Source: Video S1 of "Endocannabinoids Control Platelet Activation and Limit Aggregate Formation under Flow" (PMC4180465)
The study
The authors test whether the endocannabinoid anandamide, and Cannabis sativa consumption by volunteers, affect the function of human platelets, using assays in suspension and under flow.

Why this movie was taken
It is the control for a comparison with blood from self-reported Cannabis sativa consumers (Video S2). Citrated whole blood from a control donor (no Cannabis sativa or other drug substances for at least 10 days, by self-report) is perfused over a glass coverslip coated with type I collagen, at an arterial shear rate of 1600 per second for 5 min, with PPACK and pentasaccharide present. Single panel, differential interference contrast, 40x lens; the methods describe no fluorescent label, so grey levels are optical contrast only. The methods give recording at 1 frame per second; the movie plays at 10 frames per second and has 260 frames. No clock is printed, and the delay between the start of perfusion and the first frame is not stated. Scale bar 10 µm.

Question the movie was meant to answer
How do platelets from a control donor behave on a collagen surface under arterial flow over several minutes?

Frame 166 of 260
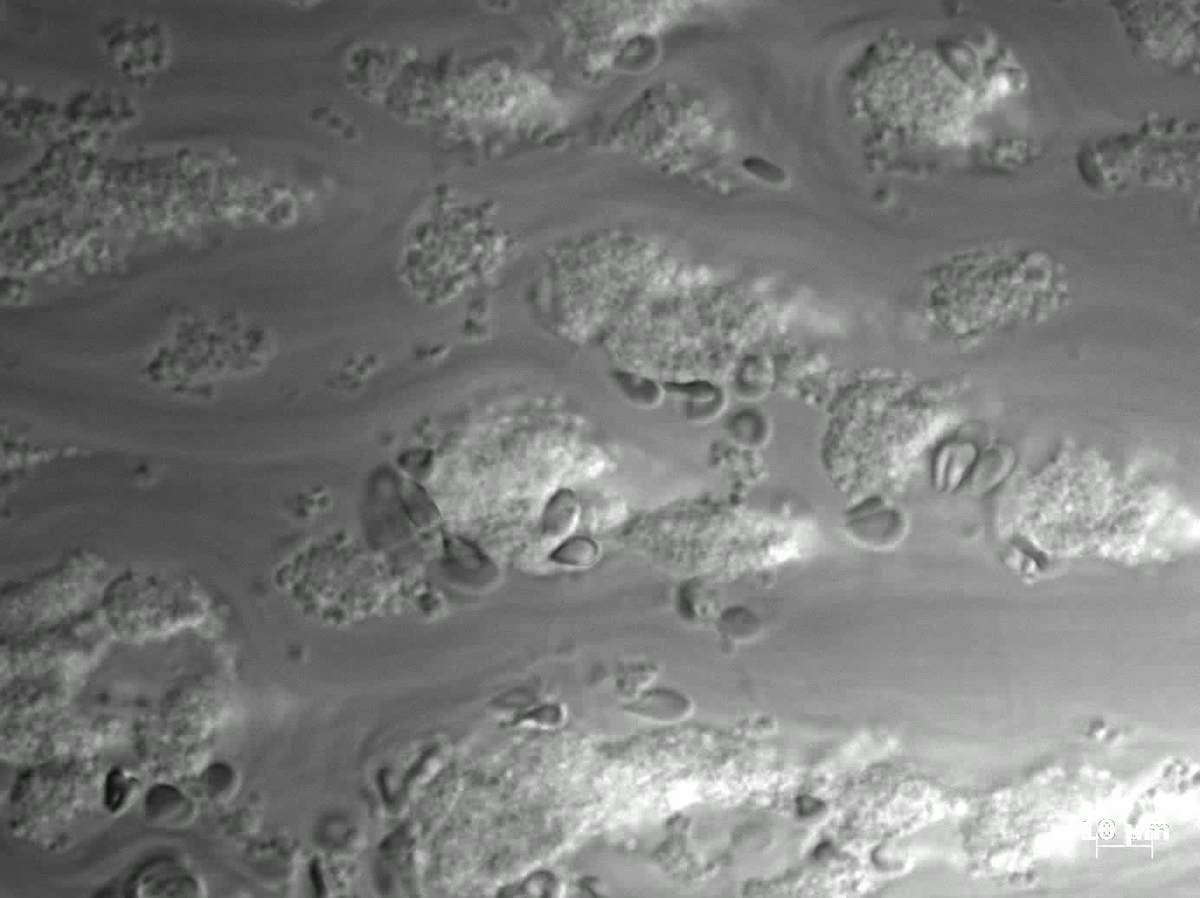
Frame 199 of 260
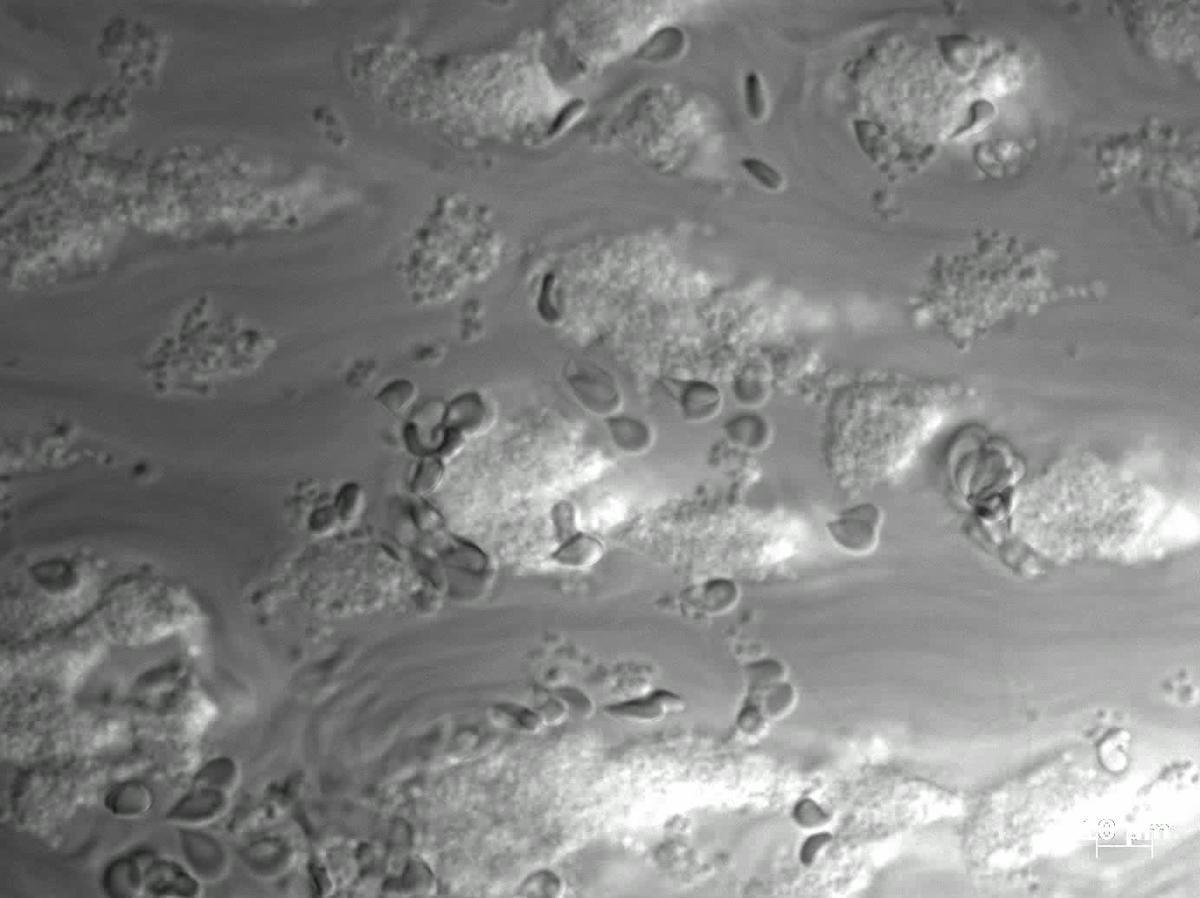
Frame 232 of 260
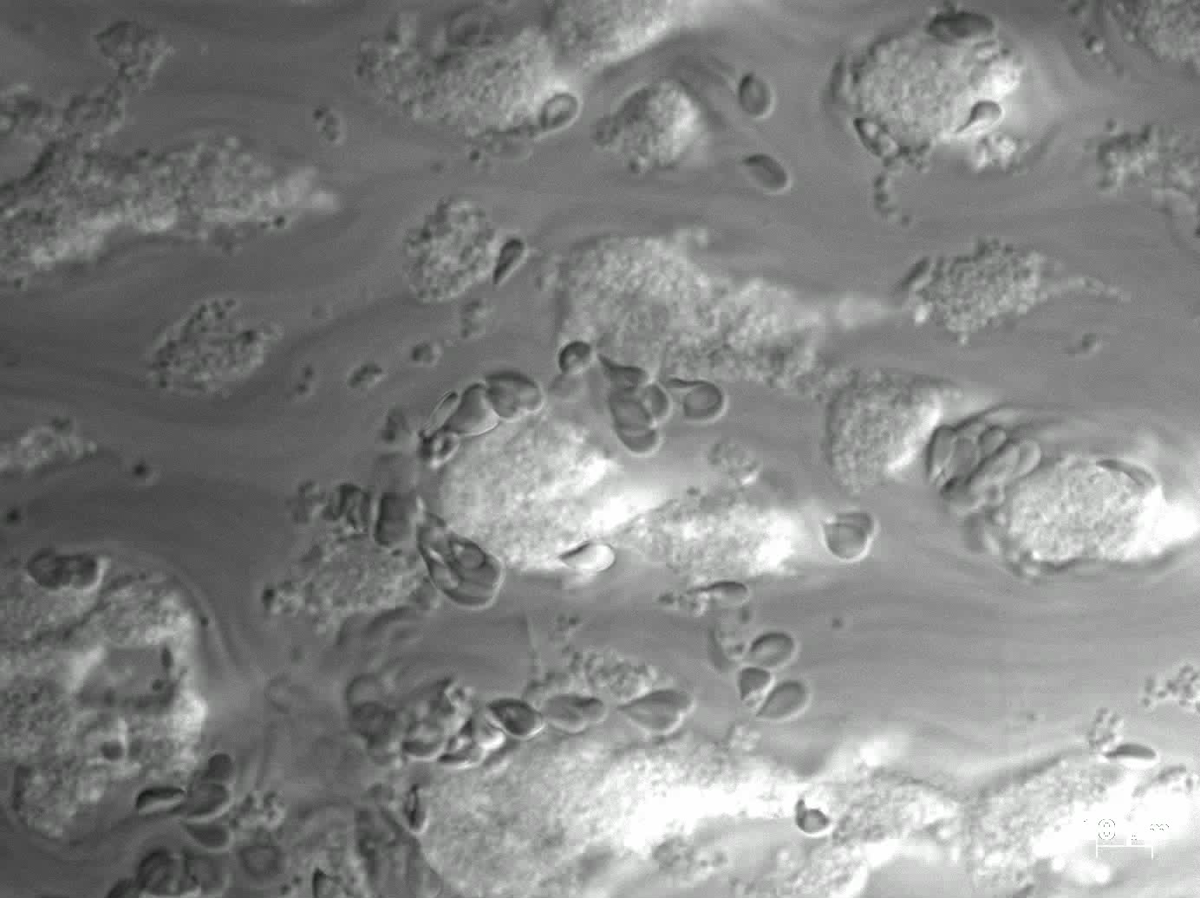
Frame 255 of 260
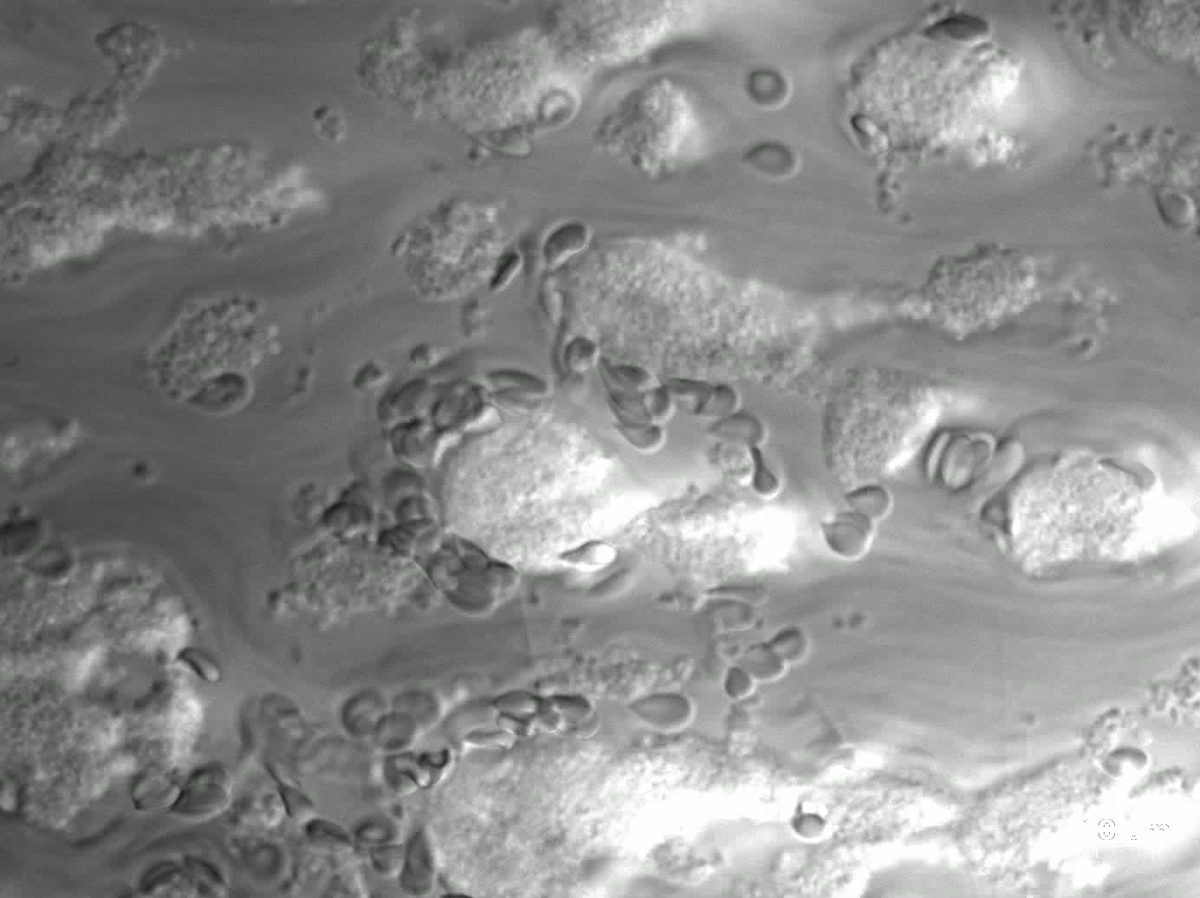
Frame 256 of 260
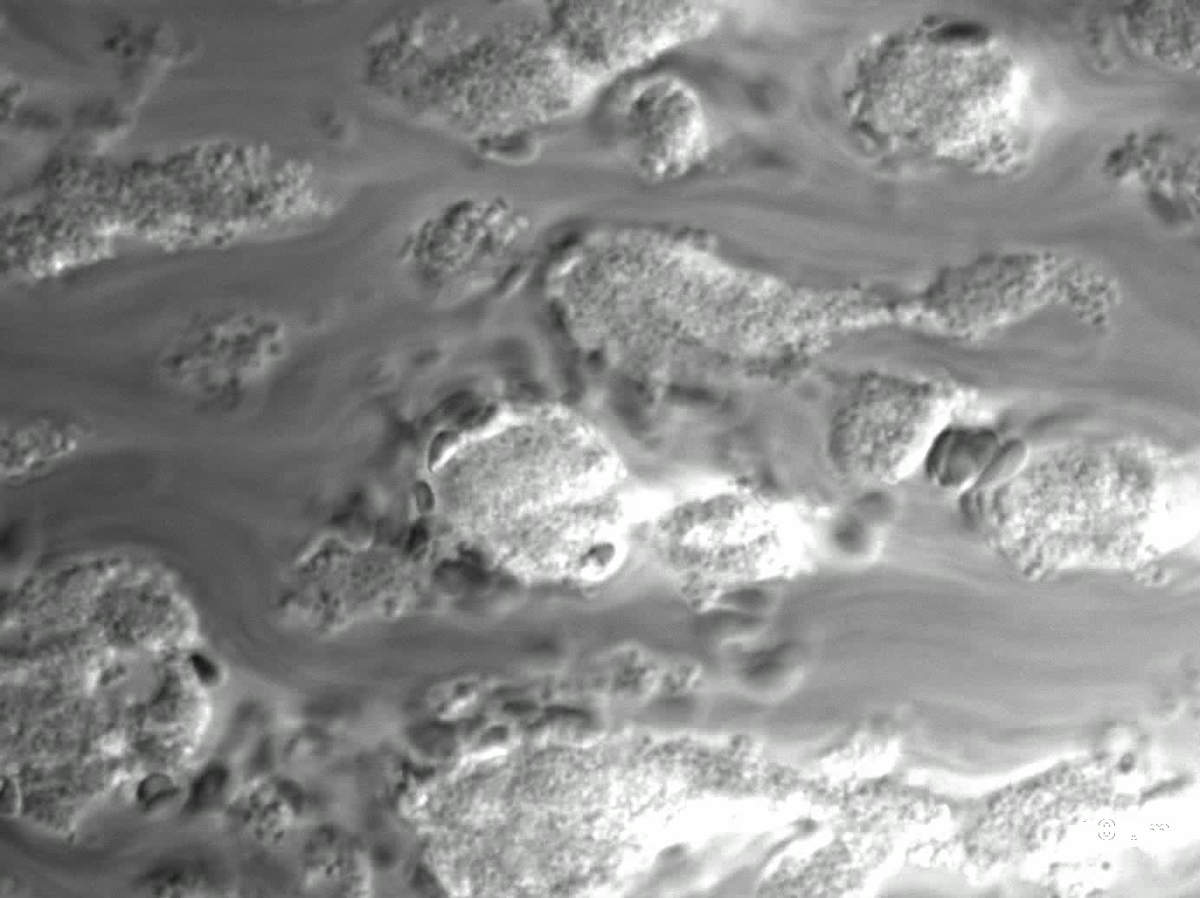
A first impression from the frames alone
A red cell held high on the platelet mass, suggesting platelet-borne tethering. Seen: one or two tapered larger cells occupy this shoulder through most sampled frames from about 141, and one remains to the end. At frame 256, when focus rises and the teardrop-site cells blur, a shoulder cell stays recognisable with a defined outline against the platelet mass. Inference: this cell is held by platelets or material on them and not directly by collagen, so at least two anchorage types may exist in one field. Other work reports red cell-platelet contacts, but no ligand is visible here. Sampling cannot exclude replacement of the cell.

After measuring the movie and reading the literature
A red cell held beside a platelet clump
One red blood cell stays lodged at the downstream edge of a platelet clump for about 100 frames, but the movie cannot show how high it sits, or whether platelets hold it or it is only caught in a sheltered notch.

The claim that this red cell is held high on platelets is not established, because the only available height test failed its control. I placed six boxes on thrombi without red cells; their edge steepness at the focus step ranged from 0.63 to 1.25 of the earlier value. The shoulder cell, at 0.82, falls inside that range. Platelet texture and saturation can therefore produce its apparent resistance to blur.

What is seen is narrower. In this control perfusion, red cells lodge around platelet thrombi late in the movie. At the downstream shoulder of the central-left thrombus, frames 137-153 show turnover, with several cells folding over each other and leaving. From 154 one tapered cell, narrow end upstream, stays to 255, and a cell in the same place remains to 260. That is one cell; a swap shorter than a second cannot be excluded.

The focus step at 256 is real and fits an upward move: four of four thick masses gain texture (1.25-1.32x), while isolated platelets fall below half. Four of four red-cell regions on open glass lose about half of their edge steepness (0.47-0.55). Seven regions touching thrombi range from 0.62 to 1.10, so the shoulder cell is not special. One of these, on the bottom thrombus, blurs like glass cells when contrast is not normalised (0.53). Rays across the shoulder cell's own outline are mixed: two weaken by about a fifth and one is unchanged. Its teardrop shape becomes a dark oval with a halo, and it was clearly outlined in the low plane up to 255.

The cell shifts 12 px downstream over 100 frames, the adjoining platelet strip 6, and platelets on glass 1. This hints at a hold on soft platelet material, but shape change contributes, and a teardrop on glass also shifts by 5 px.

The cause is untested. I judge platelet-linked adhesion about 50%, wedging in a sheltered notch 30%, and anchorage on the glass 20%. A simulation reports slow flow just downstream of thrombi. DIC shows neither contact plane nor ligand.

Video S2 has no arrested red cells in the frames viewed, but no tall thrombi either, so repetition is not testable. The source paper's Methods passages, flow results, Discussion, Figs 2, 6 and S1 do not mention or clearly show arrested red cells. The nearest paper opened, a review, already describes red cells in platelet thrombi with FasL/FasR contact in mice. What remains is one ordinary example with an unknown anchor. Confocal sections with red-cell and platelet labels would decide it.

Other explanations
1. Wedging in the notch in slow flow, no bond: about 30%. For: position; rapid turnover of neighbours before 154; slow zones just downstream of a thrombus in a simulation. Against: taper with an upstream point kept for about 100 frames.
2. Anchored on the glass or collagen and leaning over platelets: about 20%. For: clear outline in the low plane up to 255; failed height control. Against: blurs less at 256 than 4 of 4 glass cells, and shifts 12 px while glass platelets shift 1 px, both confounded.
3. Apparent height is a contrast artefact of platelet background and saturation: compatible with any of the above, and not excluded.
4. Replacement by another cell: seen before 154; after it under 10%.

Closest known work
Nearest opened: PMC10855956 (passages), a review stating that in anaemic mice a small population of red cells was located in platelet thrombi, with contact via FasL/FasR (it cites Klatt 2018, not opened). Same: red cells with platelet thrombi. Different: no height or single-cell persistence in DIC in the passages read. What is left as new: only one human cell's stay on a thrombus flank. PMC5332109 (passages): calcium-loaded red cells bind endothelial von Willebrand factor without platelets at 100 per second; different surface, shear and treatment. PMC3788741 (passages): simulated near-wall velocity drops before and after a thrombus; supports the shelter rival. PMC10949759 (abstract opening in search only): red cells bind fibrin.

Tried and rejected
Box edge steepness and texture as height measures: rejected near thrombi, because 6 no-cell boxes span 0.63-1.25. The single-frame baseline at 255 was replaced by the mean of 246-255. Outline rays: mixed and saturated. Stage drift: glass platelets moved 1 px. Upper mass-edge tracker not used (match 0.60). Video S2 as a negative control: uninformative. Ten searches found no direct match (30 among nine listed result sets).

